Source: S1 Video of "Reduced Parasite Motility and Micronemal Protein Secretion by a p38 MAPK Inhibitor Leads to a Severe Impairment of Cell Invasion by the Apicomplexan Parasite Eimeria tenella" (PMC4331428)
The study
The authors test whether inhibitors of MAP kinase pathways affect entry of E. tenella sporozoites, the first invasive stage, into cultured epithelial cells, and whether any effect comes from the host cell or the parasite.

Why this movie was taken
It is the solvent control (DMSO, no inhibitor) of a motility assay without host cells. Sporozoites freed from sporulated oocysts (Wisconsin strain, expressing YFP) were kept 1 h at 37°C with DMSO in culture medium with 5% serum, in a 24-well plate, then recorded for 30 s. Companion movies show parasites with the p38 MAPK inhibitor SB203580 (25 µM), or pre-treated and then chased. Single panel, 137 frames; no printed clock or scale bar. It looks like transmitted light; the paper does not state the optics, and colour is not described as a marker. The paper does not say what the differently shaped bright and dark bodies are.

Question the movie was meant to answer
Do sporozoites in solvent alone move during the recording, how many, and in what way?

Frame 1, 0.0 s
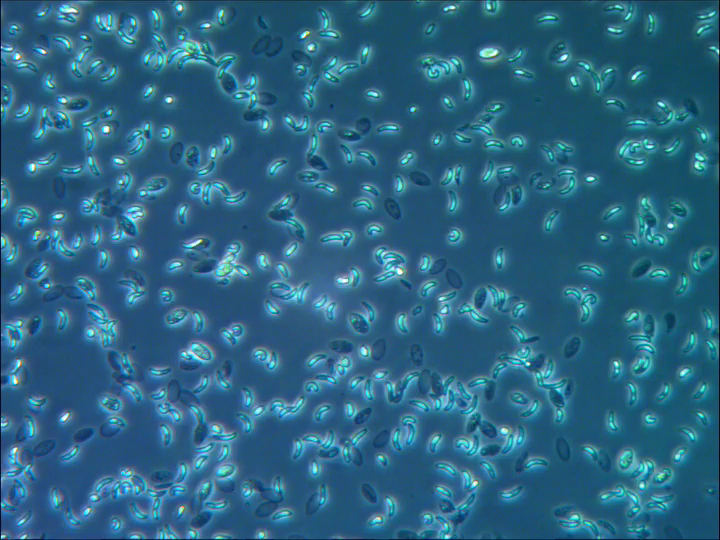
The sample is a dense suspension of *Eimeria tenella* sporozoites settled without host cells, so any active movement must come from the parasites themselves. Most cells are slender, free crescents, the form expected of a sporozoite whose pellicle is braced by subpellicular microtubules. Their bright interiors, probably phase contrast, likely include the refractile bodies, protein-rich stores typical of this stage. The larger dark ovals are probably sporocyst shells emptied at excystation; granular or bright ovals may retain residual material or unreleased sporozoites.

In apicomplexans generally, calcium and cGMP signalling releases adhesins from apical micronemes, and actin-myosin motors beneath the plasma membrane drive them rearward, so the cell glides forward on its substrate. Gliding also powers host entry, so the assay asks whether this machinery runs in DMSO alone, as the baseline for SB203580.

After an hour at 37°C, many sporozoites keep a smooth, bright outline, suggesting largely intact cells. Some are straight or gently bent, while others are curled into hooks or near-rings, and several gather around shells. Curling could be active flexion, a resting shape or a tilted view, and clustering could be simple adhesion. One frame cannot show which cells are moving; that requires displacement or shape change against stationary neighbours and shells.

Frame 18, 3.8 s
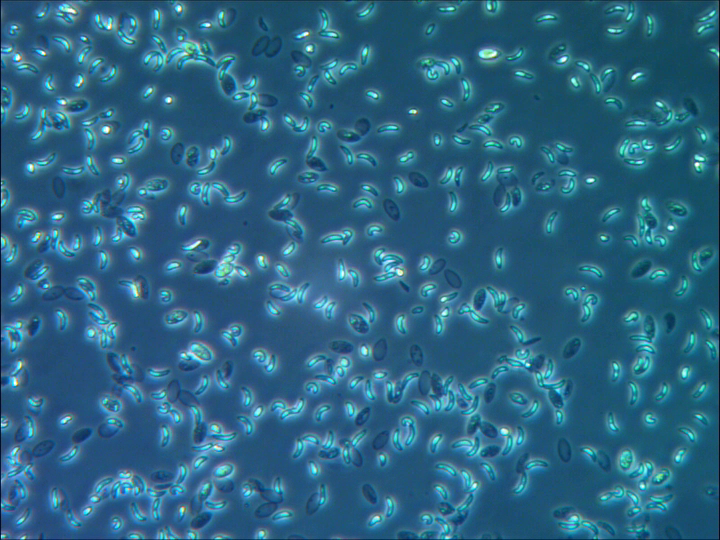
A small minority of sporozoites are actively moving in solvent alone, and some briefly travel, while most of the hundreds in view, and most shells, hold their positions. That stable background argues against bulk flow. The central cell beside a crescent-shaped neighbour starts tightly curled, springs open at about 1.2 s, then slides roughly half a body length along its own axis by 3.3 s and pauses with its trailing end bright, probably tilted. Another sporozoite leaves a group of neighbours, covering about half a body length in 0.9 s. Low in the field, a free crescent advances and turns until its tip meets a shell. Movement this fast and along the cell's axis is unlike thermal jostling, so the actin-myosin motor is probably engaging.

Left of centre, a sporozoite against a dark shell shifts and brightens while the shell turns upright, suggesting that the parasite is pushing or dragging it.

Each forward bout ends within a body length. Probably adhesion is brief or patchy, which would favour short slides and pivots over continuous gliding. The still cells may be resting, firmly stuck or inviable.

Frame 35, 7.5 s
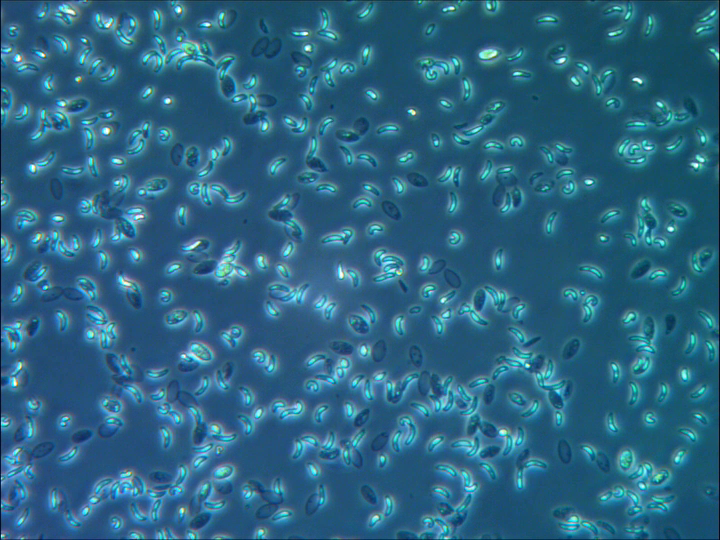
Some sporozoites in DMSO are now bending, others springing open. A crescent at the lower left and another near the top each bend progressively over about 4 to 5 s into a hook or near-ring and hold it, and one of an end-to-end pair below centre bends over about 3 s. By contrast, two hooked cells elsewhere open into crescents within about 0.4 s. Slow bending and fast opening suggest that force, probably from the motor working against an attachment, loads the microtubule-braced pellicle, which then recoils; active straightening is also possible.

The parasite on the dark shell passes from lying across it to projecting beyond its upper end, while the shell ends below it, having shifted the opposite way. That suggests real traction, probably adhesins drawn rearward by actin-myosin, with the loose shell recoiling.

Near the upper left, the sporozoite that had just left its neighbours shortens within about 2 s to a small bright body and stays so, probably standing on one pole; *Toxoplasma* tachyzoites also rise and twirl on their posterior end. An isolated cell at the upper right begins to swing its long axis round. The central cell holds its tilted pose. Most others are still, and no cell glides over several lengths.

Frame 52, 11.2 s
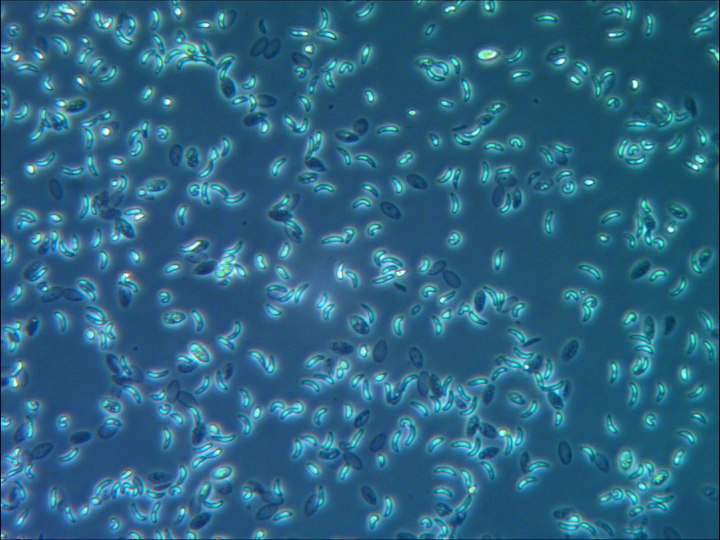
Some curled sporozoites are straightening, which makes flexion a clear part of the DMSO baseline. Left of and below centre, three hooked or ring-like cells open into crescents at about 7.8, 9.1 and 9.6 s, each within 0.2 to 0.4 s, and stay open while close neighbours hold still. Staggered timing argues against a fluid disturbance. Probably each cell held itself bent by motor force against an attachment, then let go, and the microtubule-braced pellicle sprang back; active straightening is also possible. Many other hooks persist.

Short travel also resumes. Above centre, a cell that had just opened covers about two thirds of a body length in 1.3 s and lines up beside a neighbour. Below centre, a parasite lying along a pale shell slides out past its end by about half a body length within 2 s. Both then stop, as if adhesion or motor drive lapses after a single stroke.

The parasite on the dark shell first swings upright from its upper end, and the shell turns upright with it by about 8.5 s; it then folds over that end within about 1.5 s while the shell stays put. The upper-left cell that seemed to stand on one pole lengthens again. The isolated upper-right cell keeps sweeping, by now through about 90 degrees from its starting direction, without leaving its place.

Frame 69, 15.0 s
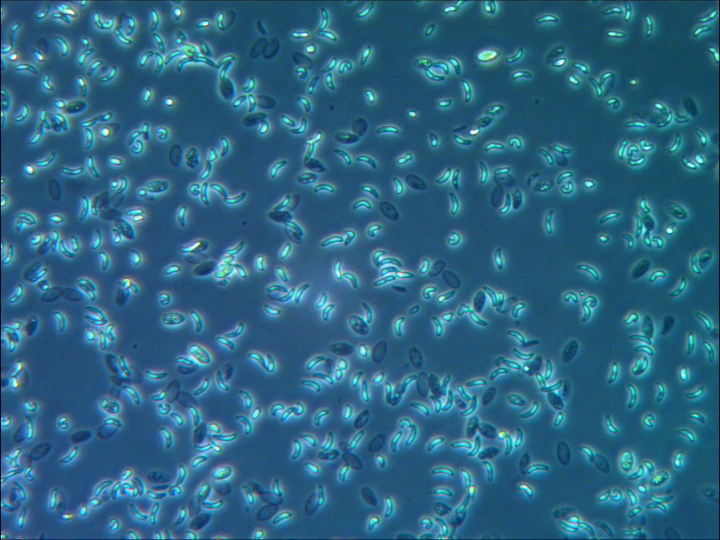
Sporozoites in DMSO mostly tilt in place now, and the short slides have paused. The isolated upper-right cell, which had been sweeping round, shortens steadily to a small spot by 15 s, so it has probably risen to stand on one pole. The central cell lengthens from an upright, bright-ended body into a crescent, lying down again. Just to its right, a bright, pointed sporozoite in a cluster keeps its pose for over 2 s, then settles late in the interval into a longer crescent beside its neighbours. Others do the reverse: at the lower left, beside a pale shell, a crescent shortens within about 1 s to a compact bright body, and low and right of centre the crescent that had touched a shell is clear of it and begins to shorten. Tilting thus runs both ways and out of step between cells, as expected if each parasite controls its own motor and adhesion.

The parasite on the dark shell left of centre stays folded as a compact hook at its end, and the shell barely moves, so they remain attached while the motor probably rests.

At least two more hooks open quickly. Most neighbours are still and no multi-length glide appears; force probably acts through too few contacts to carry cells far.

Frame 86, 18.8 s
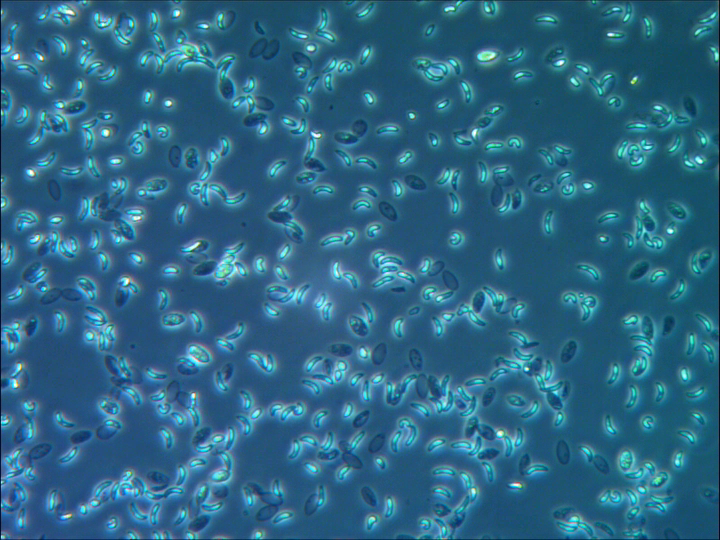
Sporozoites in DMSO now reach for shells and pull on their surroundings. At the lower left, a free crescent that had lain beside a pale shell straightens, touches the shell with its tip by about 15.7 s, then bends, draws itself onto the shell and stands on end. Nearby, in a cluster around a darker shell, a bright parasite pushes its tip up among its neighbours, then backs out over about 2 s, and a neighbouring crescent is swung through more than 60 degrees as it does so. Displacing another cell needs force, so the motor is probably pulling through firm contacts.

Left of centre, two well-separated parasites stay coiled into near-rings, then open into crescents in the same 0.2 s step at 17.8 s. Cells between them hold still, so a jolt of the fluid is unlikely and the coincidence may be chance. The quick opening fits release of a held bend with recoil of the stiff pellicle, though active straightening remains possible. In a cluster at the right, a long crescent instead bends slowly into a hook over several seconds.

Low and right of centre, the shortening parasite stands fully on end by about 17.4 s, then lies down pointing the other way, so tilting reverses and carries some rotation. No cell makes a sustained glide.

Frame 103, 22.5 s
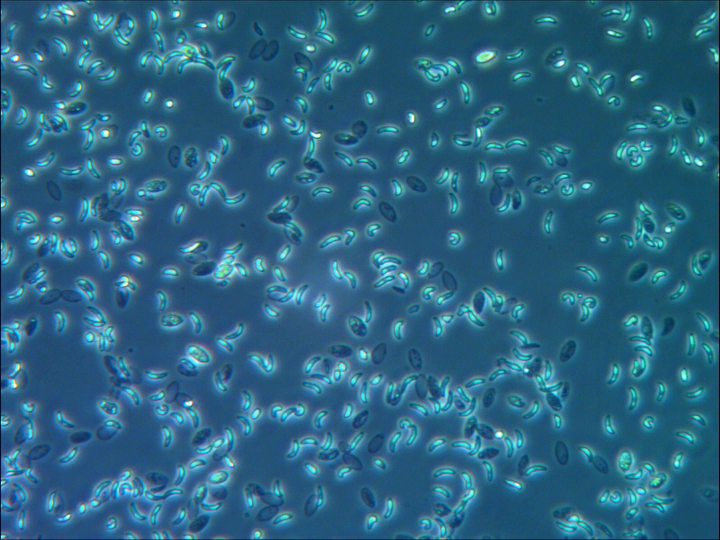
Sporozoites in DMSO are repositioning around their attachments, and at least one hauls a shell. The cluster parasite that had pushed among its neighbours at the lower left comes to rest end to end with a pale shell, which emerges from beneath them by about 20 s as if drawn out behind it. Close by, the parasite that had reached another pale shell swings onto its end within about 0.6 s, then stays short and bright, probably pivoting on one contact and pausing.

At upper right, the isolated parasite that stood as a bright point lengthens over about 3 s into a crescent pointing as it did at the start. Another above centre brightens and elongates in similar steps. Both probably tilt down toward the substrate; brightness here follows orientation and focus, so it need not mean more YFP. The upper-right cell's sweep, rise and return suggest a body attached at one pole, like the waving described for *Plasmodium* sporozoites (PMC8557484).

Their gradual change contrasts with the quick openings: right of the upper centre, a hooked cell opens into a crescent in about half a second while adjacent cells largely keep their places. Still no multi-length glide appears. Localized adhesion remains a guess, since weak or intermittent motor activation would also give movement without travel.

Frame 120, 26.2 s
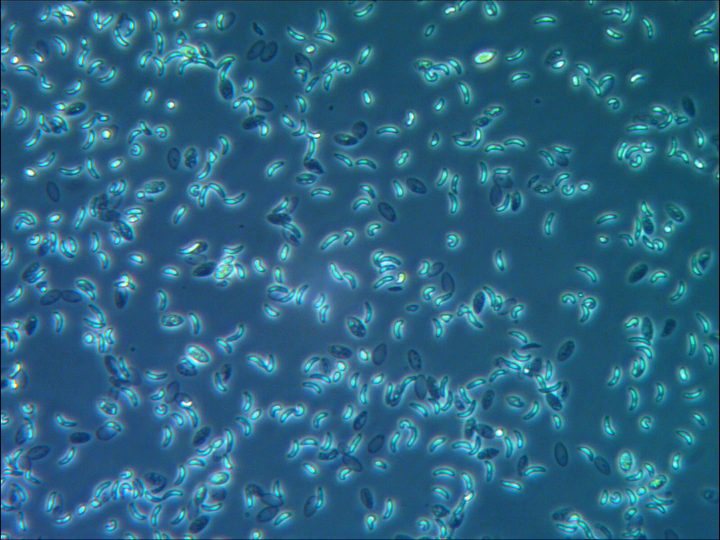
Activity in DMSO is quieter over this interval, with a few sporozoites shifting pose while nearly all neighbours hold still. The clearest travel is by a crescent that had lain against a shell-bound cell at the upper left: it straightens and slides along its own axis by nearly half a body length between about 22.8 and 24.5 s, then stops. This is again a short stroke, probably one engagement of the motor, rather than a glide.

Lower left, the parasite on the pale shell's end ends its pause: its compact, bright body lengthens within about 2 s into a short crescent capping the shell, then changes little. It probably rolled or tilted down around the same contact, so the earlier stillness was a rest between bouts rather than loss of viability. In the cluster at the right, a hooked cell opens into a crescent at about 23.5 s.

Just right of centre, a parasite in the stacked cluster shortens from a crescent to a bright, compact hook, and low in the field a cell in a chain of crescents shortens and brightens by about 25 s. Both probably tilted one pole out of the focal plane. The parasite on the dark shell left of centre barely moves, although it was swinging earlier.

Motor activity therefore appears intermittent within single cells, so a snapshot of still cells would underestimate the motile fraction. No sustained glide is seen.

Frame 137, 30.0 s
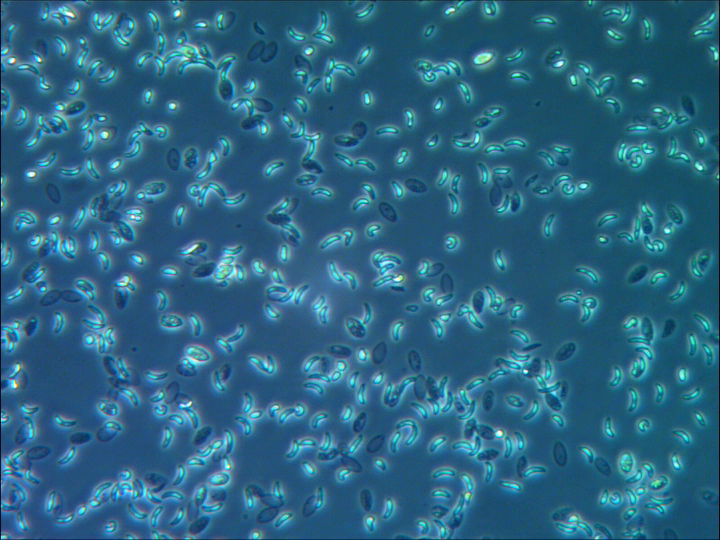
Sporozoites end the DMSO recording still flexing, and unbending is the main activity after the quieter spell. Low in the central field, a hooked parasite within a nested pair opens at about 27.5 s into a broad arch around its neighbour and stays open. Near the top, another opens between about 28.5 and 29 s. Three widely separated hooks, at upper left, lower left and right of centre, then open in the same 0.2 s step at 29.7 s, while neighbours and background hold still. No jolt accompanies them; the coincidence may be chance or a shared trigger, so cell-by-cell control is not certain here. Two of these cells, the one near the top and the one at lower left, began the movie as crescents, bent over several seconds and stayed hooked for about 20 s. A full cycle of slow bending, holding and rapid release favours an actively held bend with elastic recoil.

The isolated upper-right cell begins its sweep again, in the same direction as before. In the stacked cluster right of centre, the bright parasite swings from upright toward flat, keeping its place, probably by pivoting on one contact.

Solvent alone therefore permits intermittent flexing, tilting, pivoting and slides of up to about a body length in a minority of sporozoites, with no clear sustained glide. Whether p38 MAPK inhibition reduces this activity requires the companion movies.

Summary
Eimeria tenella* sporozoites, kept in solvent without host cells, move in brief bouts while most neighbours hold still. At 0 s many are free crescents and others are hooks or near-rings among probable sporocyst shells. By 3.8 s the central cell has uncurled and slid about half a body length; by 7.5 s several crescents have slowly bent into hooks, and a parasite left of centre projects from a dark shell, which it has turned. Between 7.5 and 11 s several hooks spring open and two cells make short slides. By 15 s an isolated upper-right cell has swept round and stood on end. By 20 s one parasite has climbed onto a pale shell and another has apparently drawn a second out; five hooks open between 27 and 30 s.

In related parasites, actin-myosin beneath the plasma membrane moves surface adhesins rearward to drive gliding. In *Eimeria*, cytochalasin D, which blocks actin assembly, stops gliding (PMC10081493). Here the same machinery probably bends, pivots and briefly propels cells, while the microtubule-braced pellicle may spring bent cells open. Why bouts do not become sustained travel is unresolved; localized adhesion or weak motor activation are both guesses.

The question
Sporozoites do move in solvent alone, so the movie answers this clearly; it answers the number and manner only partly. At least about thirty-five individuals, among several hundred, clearly change pose or place; this is a lower bound, since bouts are brief and cells pause. Slow turning in place by isolated cells may be thermal and is not counted. They tilt, pivot, curl, unbend, displace shells and slide by about half to one body length. The farthest-moving cell that could be followed ends about one and a half body lengths from its start, and none makes a clear multi-length glide. Comparing 0 with 3.8 s shows the central cell uncurled and moved; 0 with 7.5 s shows crescents curled; 7.5 with 11.2 s shows hooks opened; 22.5 with 26.2 s shows a crescent that slid; 26.2 with 30 s shows more openings. One control cannot show an inhibitor effect.

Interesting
First, bending is slow and opening is fast. Curling takes about 3 to 5 s where it can be followed, but most hooks open within 0.2 to 0.5 s, and two cells complete the whole cycle. They may be loading an elastic pellicle with motor force and then losing grip. The asymmetry is well supported; the mechanism is not. Faster recordings with cytochalasin D would test whether bending needs the motor. Three distant hooks opening in one step may be chance or a shared trigger.

Second, some of the most active parasites work against shells: one turns a dark shell, and another appears to draw a pale shell from among its neighbours. Shells might offer better adhesion, or merely make force visible. Traction is likely; preference for shells is uncertain. Comparing purified sporozoites with and without added shells, and tracking inert beads, would separate these.

Third, single cells slide briefly, then rest or stand on end. In *Plasmodium*, sporozoites attached at one end wave, and a second adhesion is thought to be needed for gliding (PMC8557484); *Eimeria* may stall at a similar step, or calcium-driven adhesin secretion may come in bursts. Intermittency is fairly sure, its cause a guess. Calcium imaging during longer recordings, on different coatings with and without serum, could distinguish signalling from attachment.

